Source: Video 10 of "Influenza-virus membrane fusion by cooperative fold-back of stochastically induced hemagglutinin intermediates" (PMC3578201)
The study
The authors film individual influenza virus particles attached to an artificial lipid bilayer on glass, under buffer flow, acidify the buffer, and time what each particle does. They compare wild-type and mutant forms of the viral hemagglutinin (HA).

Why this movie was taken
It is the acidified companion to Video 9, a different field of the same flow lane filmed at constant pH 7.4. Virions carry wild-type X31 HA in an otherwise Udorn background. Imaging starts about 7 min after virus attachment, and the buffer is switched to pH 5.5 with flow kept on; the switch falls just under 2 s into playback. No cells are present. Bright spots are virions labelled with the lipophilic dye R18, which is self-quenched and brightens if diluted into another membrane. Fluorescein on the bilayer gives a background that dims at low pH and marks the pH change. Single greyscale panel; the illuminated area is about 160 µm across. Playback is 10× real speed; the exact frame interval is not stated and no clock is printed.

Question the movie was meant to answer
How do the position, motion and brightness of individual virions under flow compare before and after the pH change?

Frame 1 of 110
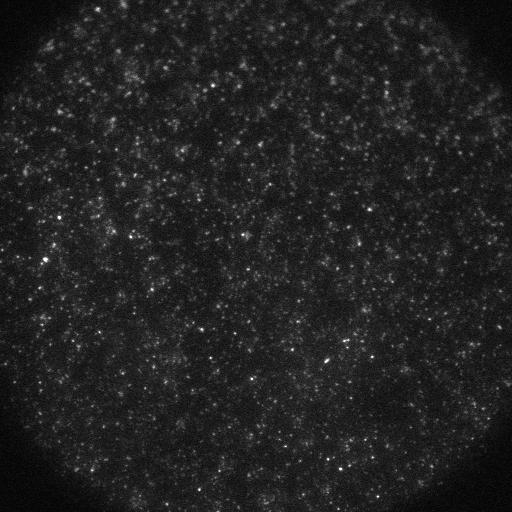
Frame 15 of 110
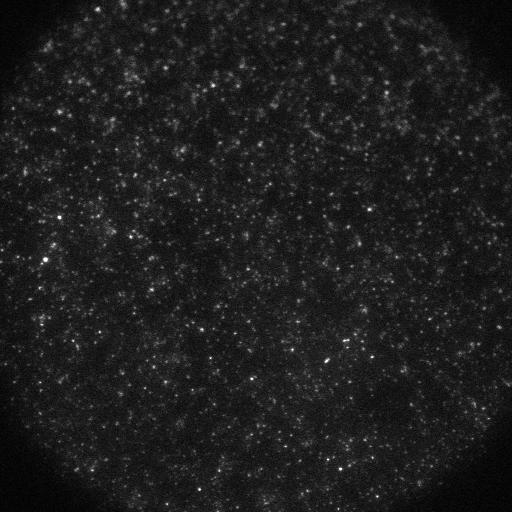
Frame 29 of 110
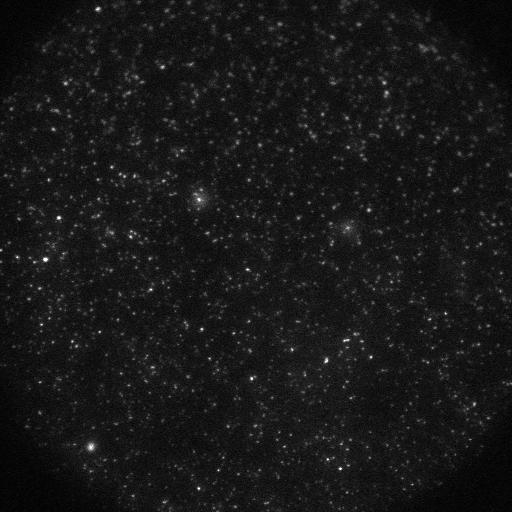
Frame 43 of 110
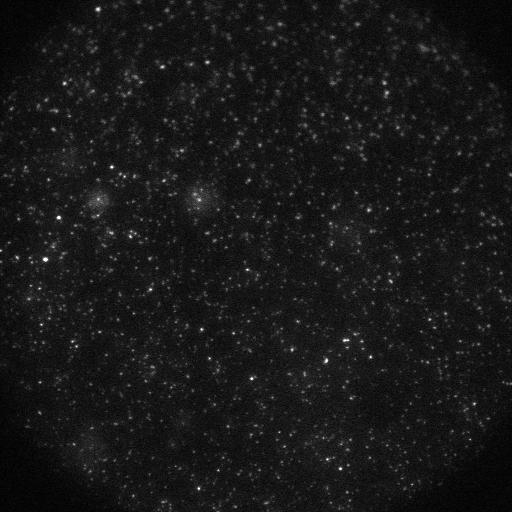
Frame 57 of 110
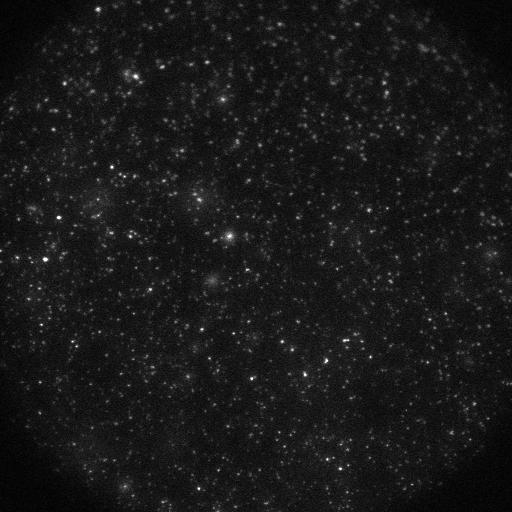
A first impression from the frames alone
Acid first releases docked virions into a shared downstream slide, then re-arrests them more firmly. Frames and note measurements: points that kept their sites at neutral pH begin to slide in one direction as fluorescein starts to fall, starting before the fall is half complete, and have stopped by about frames 35-40. A simple docked-then-anchored scheme predicts only less motion after acid. Inference: HA1 heads lose receptor grip (or the sialic acid contact weakens) before enough fusion peptides are inserted, leaving a short weakly held window in which a virion could be lost or moved. A flow surge at the buffer switch is the main rival; neuraminidase activity is less likely.

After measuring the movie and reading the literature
Acid briefly frees docked flu particles, then anchors them
In one film, when acid reached flu particles sitting still on an artificial membrane under flow, 169 of 739 slid downstream for some seconds and then nearly all motion ceased; the authors already report this as acceleration followed by arrest.

The cause of the release cannot be settled from these movies: none has a neutral-to-neutral switch, tracer beads or a neuraminidase block. What can be counted is the motion itself.

Influenza particles held on a membrane by many weak sugar contacts should, in the simplest scheme, only become harder to move once acid makes hemagglutinin insert into that membrane. Video 10 shows an extra step. Before acid, 93.5% of 790 followed particles stay within 1 px. As fluorescein falls, 169 of 739 docked particles slide more than 3 px downstream and one upstream; the same selection in neutral Video 9 gives 26/694 and 28/706. Motion then dies: 0/661 move late in the film. First movement precedes the fluorescein half-fall at frame 15.7, but the median slider starts at frame 17 and stops at frame 24, so the first reader's timing is right for onset only.

Arrest by inserted fusion peptides is the authors' established model and fits. A short flow pulse fits less well, because starts and stops are spread and late movers are as fast as burst movers at two of three cut-offs, though slower at the lowest. Several results go the other way. In Video 2 sliding starts while fluorescein is still full, so flow alone can free neutral virions. Nominal flow in Methods is higher for acid buffer than for earlier washing steps. Movers also become somewhat faster, and bright fixed spots shift by a sustained 0.4 px. The legend's constant flow and the match to acid arrival still favour the acid buffer, but citrate replaces Hepes too. HA1 losing its grip on sialic acid is inference.

The release from a still baseline is seen in one movie. Videos 1 and 2 show slide then arrest; Udorn and D112A X31 virions (Videos 4, 7) show no slide.

The paper already says this: on pH drop X31-HA virions 'initially accelerate and then arrest (Video 10)', against retarded motion in Video 9, called 'low pH-induced motion'. Figures 1 to 6 and Figure 1-supplement 1 plot arrest and hemifusion, not the start of motion. What remains is a number: most of the burst is recruitment of docked particles (movers 23/1009 to 273/786) with a smaller speed gain. My earlier idea that speed does not change was tested and failed. Other papers opened give nothing closer. The finding is real and is the authors' own.

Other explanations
1. Flow rise at the switch (0.15). For: in Video 2 motion rises to 22-30% per 3 frames with fluorescein still full, so flow alone can mobilise neutral virions; Methods give 0.05 ml/min for bilayer washing and virus loading and 0.075 for acid buffer; mover speed rises in the burst; bright spots shift by a small sustained amount. Against: legend says constant flow; onset matches acid arrival in the chamber; speeds do not clearly fall as motion dies. A sustained step followed by acid arrest is not excluded.
2. Hepes-to-citrate change rather than pH (0.1): untested.
3. More neuraminidase cutting at acid pH (0.15 as contributor): untested; NA-driven rolling is known.
4. Fading fluorescein mistaken for motion (<0.02): excluded by one-way tracks and kymographs.
5. Stage drift (<0.01): shift of bright spots <0.4 px.

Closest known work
PMC3578201 (source; opened): same movie and same claim, acceleration on acidification then arrest. What is left is only the count of docked virions released and the mover speeds.
PMC4755761 (same group 2015; opened, keyword passages): X31HA-Udorn virions 'were mobile at pH drop' with a separate arrest step; no release from docking in those passages.
PMC6107293 (opened, keyword passages): NA-driven rolling and elution on sialoside surfaces; not an acid switch in the passages read.
PMC2795206 (opened, keyword passages): NA enhances HA-mediated cell fusion; no particle motion.
PMC10214370, PMC11571222 (not opened; abstract openings): receptor-density motility; low-pH HA simulation.

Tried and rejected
All-or-none release with unchanged speed: rejected, burst movers are faster than pre-acid and neutral movers at most cut-offs. Stage drift: rejected. Fading as false motion: rejected. Duplicate or spliced frames: none. Travelling acid front: not resolvable, half-fall 15.67-15.75 in all strips. Detachment count: abandoned, confounded. Creeper acceleration: 6 of 15, inconclusive. First kymograph failed on an index error, redone in a check.

